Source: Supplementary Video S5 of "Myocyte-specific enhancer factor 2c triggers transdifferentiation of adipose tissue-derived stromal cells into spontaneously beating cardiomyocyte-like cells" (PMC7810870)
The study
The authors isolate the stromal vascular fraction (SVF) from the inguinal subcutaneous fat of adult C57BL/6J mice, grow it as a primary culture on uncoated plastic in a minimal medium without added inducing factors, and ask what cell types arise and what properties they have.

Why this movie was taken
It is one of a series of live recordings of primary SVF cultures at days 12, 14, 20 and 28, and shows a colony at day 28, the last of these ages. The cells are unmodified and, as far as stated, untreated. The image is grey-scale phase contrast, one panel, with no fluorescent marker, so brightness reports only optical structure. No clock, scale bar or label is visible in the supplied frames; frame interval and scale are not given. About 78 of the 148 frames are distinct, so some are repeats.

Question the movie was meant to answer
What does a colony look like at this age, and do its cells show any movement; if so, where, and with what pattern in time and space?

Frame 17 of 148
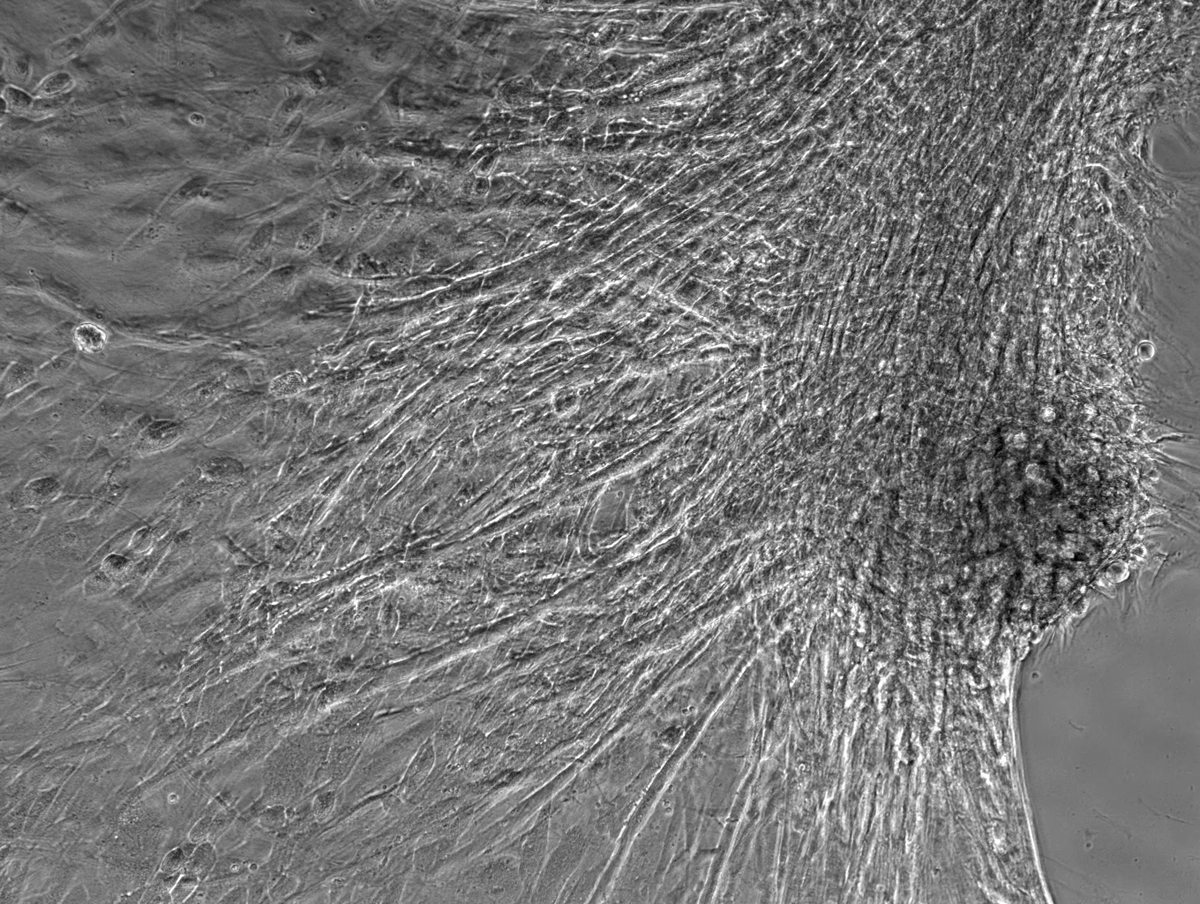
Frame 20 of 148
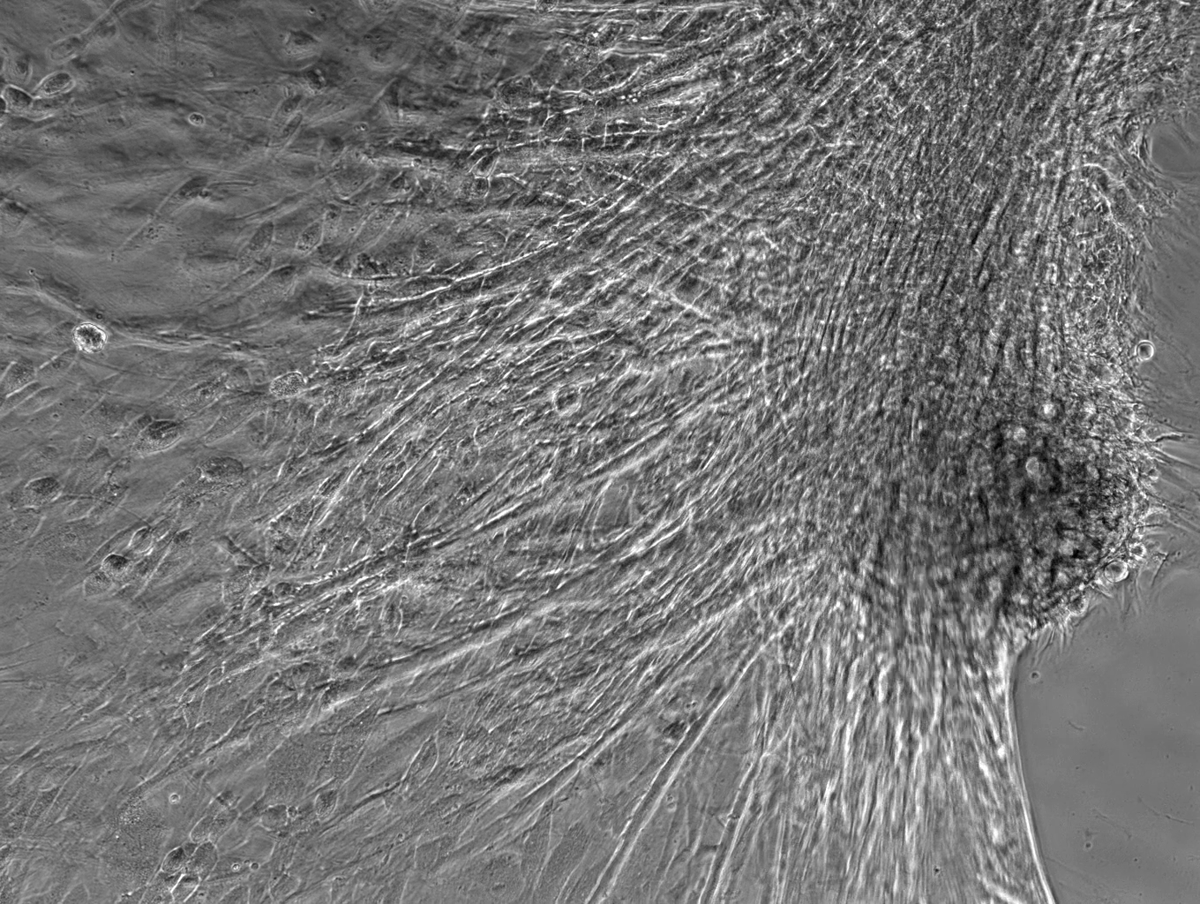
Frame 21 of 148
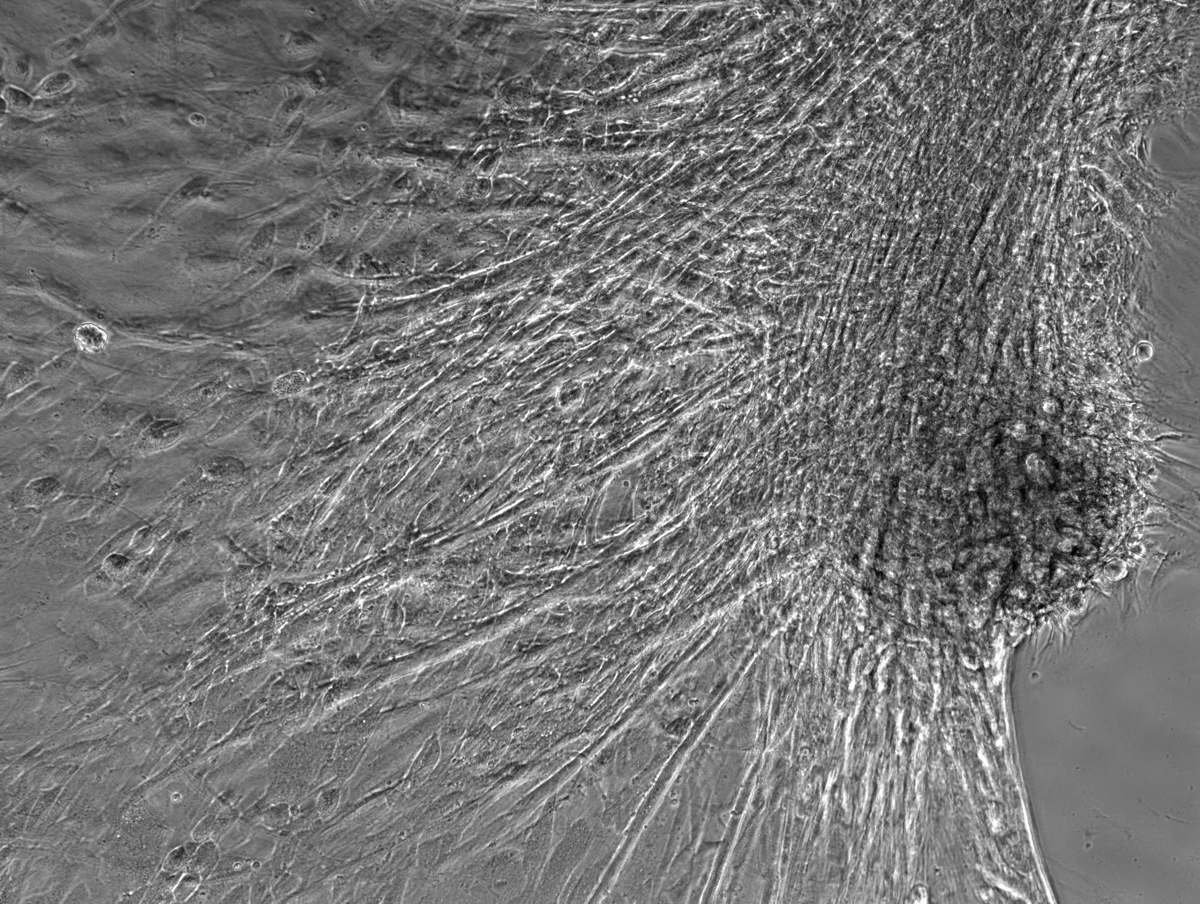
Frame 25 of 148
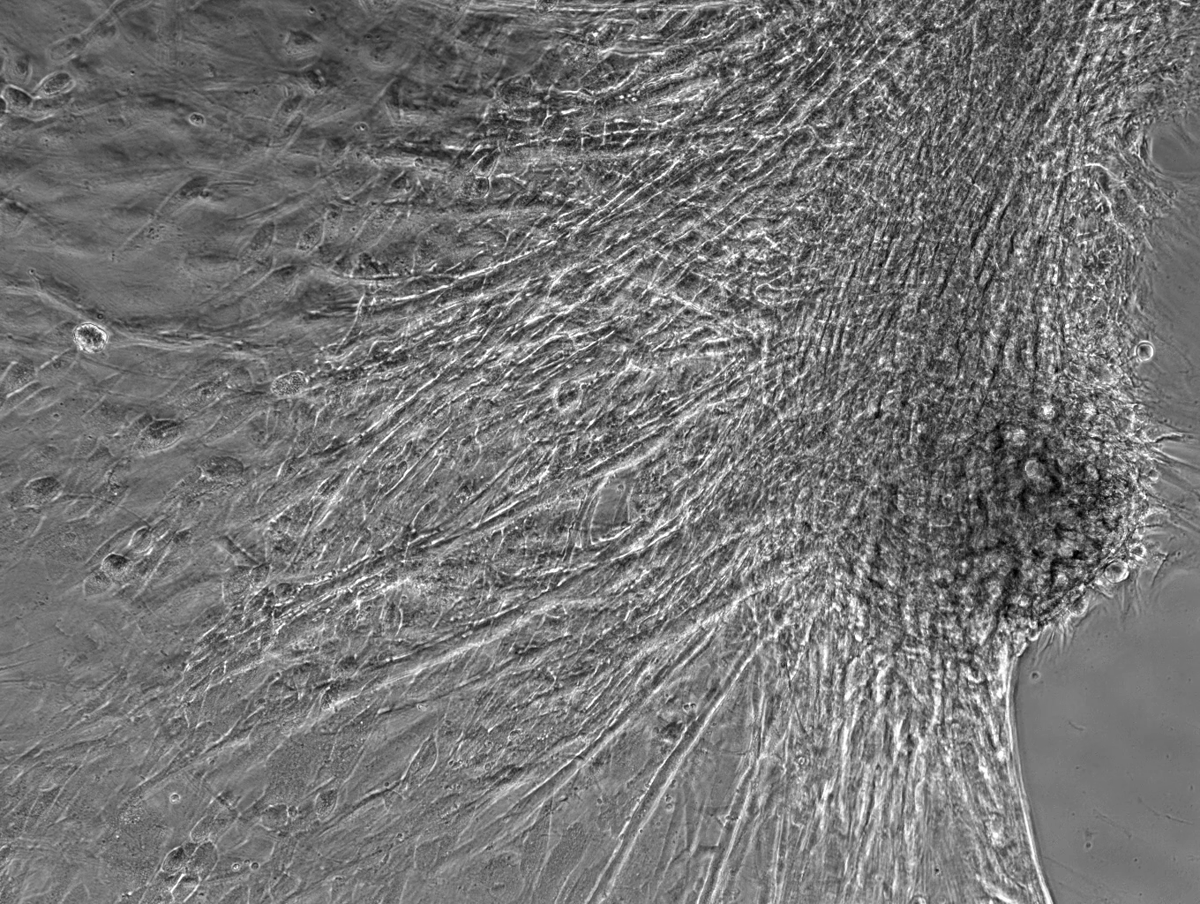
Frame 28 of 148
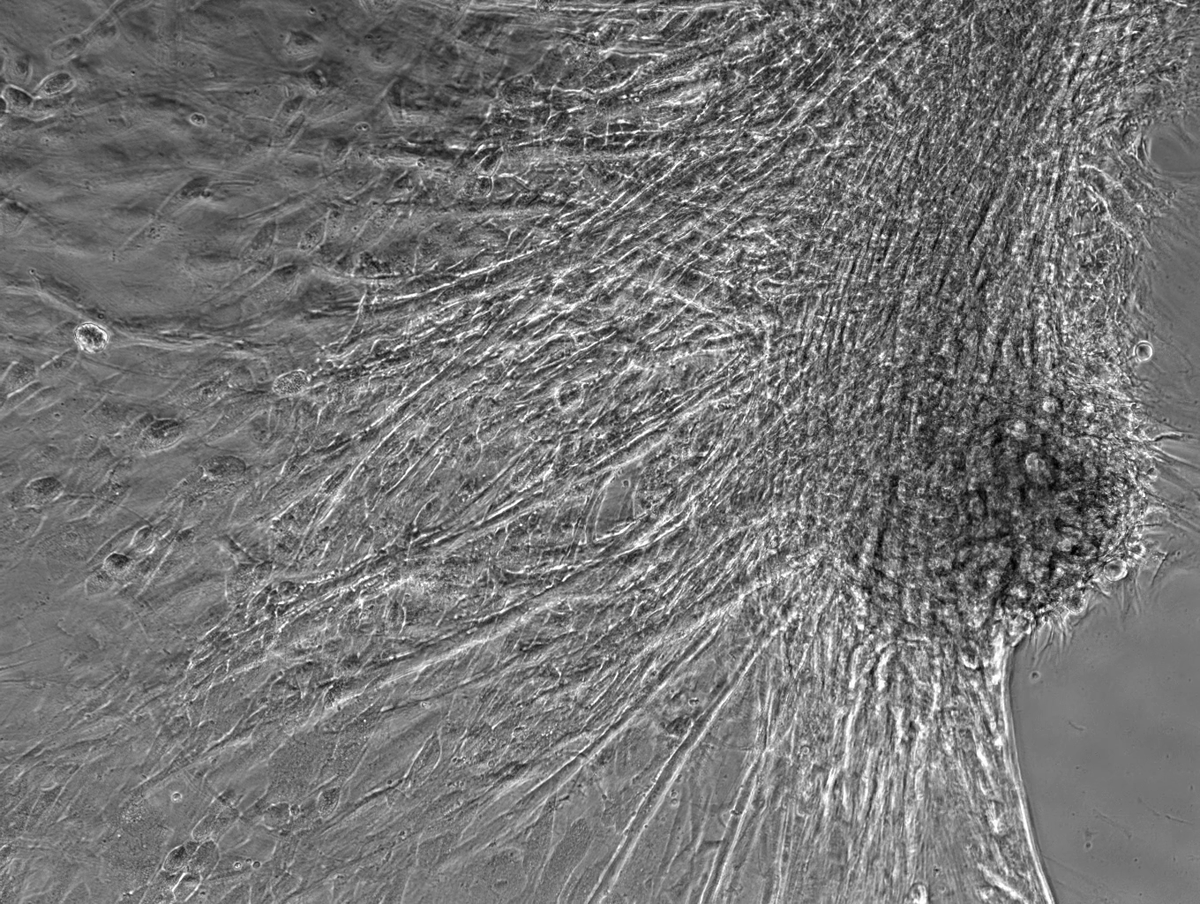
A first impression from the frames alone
A second contractile group in the side fan shortens while the mound rests. Seen: near frames 15-17, 43-47 and 80-81 the two ends of the side fan approach each other while the mound, its junction with the lower fan and the free-edge corner are nearly still. Nearby flat cells are pulled inward at the same time. In the second and fifth mound beats (frames 27-28 and 67-69) the same fan shortens together with the mound. Converging ends cannot come from focus or from towing by a still mound. Inference: one colony that looks continuous holds at least two active groups with separate triggers, so it is not a single synchronised tissue. The side fan looks like ordinary aligned stroma, so contractile cells may extend well beyond the dark mound. A global beating rate would hide this.

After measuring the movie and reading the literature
Side bundle can contract while the mound rests
In a 28-day mouse fat-cell culture, a side bundle of elongated cells sometimes shortens by itself while the big beating mound next to it rests, so the colony does not always beat as one unit; whether the two parts trigger each other is untested.

Separate triggers could not be tested here: that needs calcium or voltage from both regions, or a cut between them. The indirect test, timing, leans towards partial coupling. What is solid is narrower: part of this colony can contract while the rest is still.

The side fan's outer end moves 2.3-2.5 px inwards at frames 15-17, 80-82 and 138-139, from complete rest, with the mound within about 0.3 px of baseline; mound beats are 9-14 px. The inner end moves the other way, so the fan converges inside the frame (peak -3.5%, noise 0.15%), and the three events match each other at 0.98-0.99 but a mound-only beat at 0.12. Drift, focus and tow by the mound cannot do this. These are 3 of 9 side events. Of the rest, one starts as the mound relaxes (f43), one leads a mound beat by about a frame, four lie within mound beats.

In coincident beats the fan's extra movement has the isolated pattern in 3 of 4 beats tested; the fourth fits poorly. Ratios of fan to mound movement are spread over the 14 beats rather than falling into two clean classes.

The same site moves alone in S6, a closer view of this field. Day-20 movies S3 and S4 also show a sub-region moving with the rest at or near rest. These may be the same colony earlier, so I claim no more than one colony for certain.

Are the groups independent? Lags run from -5 to +5 frames, and some mound beats have no detectable side event. But onsets coincide rather more than shuffled timing gives in S5 (3/6 against 1.4 expected) and S3 (7/12 against 4.5), P=0.11 each, and all three isolated S5 events precede a mound beat by 2-5 frames. Intermittent coupling is the best account; independent pacemakers remain possible.

Nor does 'ordinary stroma contracts' follow. Shortening sits in a few foci, neighbours are pulled along, and the paper's own stains show that beating cells are elongated and cTnT-positive with sparse connexin-43.

The paper calls clusters synchronised from five cells in one bundle, which I confirm. I found no mention of unsynchronised regions in the passages searched and figures opened. The nearest paper says such mouse clusters beat 'in part in a synchronous way'; rat SVF cells first beat independently. The spatial map is new; the kind of behaviour is not.

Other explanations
1) Two groups intermittently coupled, one often triggering the other. For: excess coincidence in S5 and S3; all 3 isolated S5 events are followed by a mound beat, 5, 4 and 2 frames after onset; in S3 several side runs (f24, 50-52, 78-79, 88, 117-118, 140) come 1-3 frames before a main beat. Against one fixed link: side onset also follows the mound (f43 by 5 frames; f28, 68 by 1), some mound beats have no detectable side event, and S3 f16-18 and f67 are not followed promptly. This is now the leading account (0.55).
2) Fully independent pacemakers. For: variable sign and size of lag. Against: the coincidences above; few onsets. 0.35.
3) Passive tow or recoil of the mound. Against: mound and lower fan at baseline before f15, 80, 138. 0.02 for the isolated events. In coincident beats most fan movement is tow.
4) Pull from outside the top edge. For: strong convergence reaches the top of the tracked grid (y 72). Against: upper tissue moves down while the outer fan moves up, so they meet inside the frame. 0.08 as sole cause.
5) Drift, focus or codec. Against: background 0.1 px, correlation 0.91-0.95, same pattern three times and in S6. 0.01.
6) Identity: side cells skeletal-type rather than cardiac-like. Compatible but undecidable; the paper reports a mixed transcriptome, but also striated cTnT+ elongated cells and mostly MyoD1-negative beating cells at day 28. About 0.35.

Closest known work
PMC4206990 (opened), the nearest: mouse fat SVF clusters with skeletal and cardiac sub-populations, whose thick tube cells beat 'in part in a synchronous way'. Same: tissue source, cell shape, incomplete synchrony. Different: semi-solid culture, no spatial map, no account of which regions fire apart.
PMC5290532 (opened): rat SVF cells beat independently at first, then concurrently after fusion. Same: independent beating. Different: early single cells rather than regions of an older colony.
PMC3123623 and PMC8178324 (search listings only): synchronisation of cardiomyocyte networks through fibroblasts and in clusters; different cells.
Left as new: the spatial map in this colony, i.e. a day-28 side fan shortening with the mound at rest in 3 of 9 events and adding to its movement in 3 of 4 coincident beats tested.

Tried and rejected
Against my reading, all reported: coincidence above chance expectation in both S5 and S3 (P=0.11 each; S3 before f100 5/8, P=0.06); all 3 isolated S5 events precede a mound beat within 5 frames; beat f92 fails the additive test; fan/mound ratios are spread, not two clean classes; the mound-only filter was trained on the lowest-ratio beats and errs by up to about 1 px when held out; S9 is synchronous. In S3 the side trace also contains tow by the main mass, so its 12 onsets and its coincidences are approximate (trace correlation 0.49).
Rejected: drift, focus, tow for isolated events; looped frames (10 near-duplicate pairs, nearly all neighbours). The half-resolution outer-fan trace had step-like locking and was redone at full resolution. MOESM7 was opened twice. Dropped from my first version: 'all-or-none', 'uncoupled', and independent pacemakers as the favoured account.

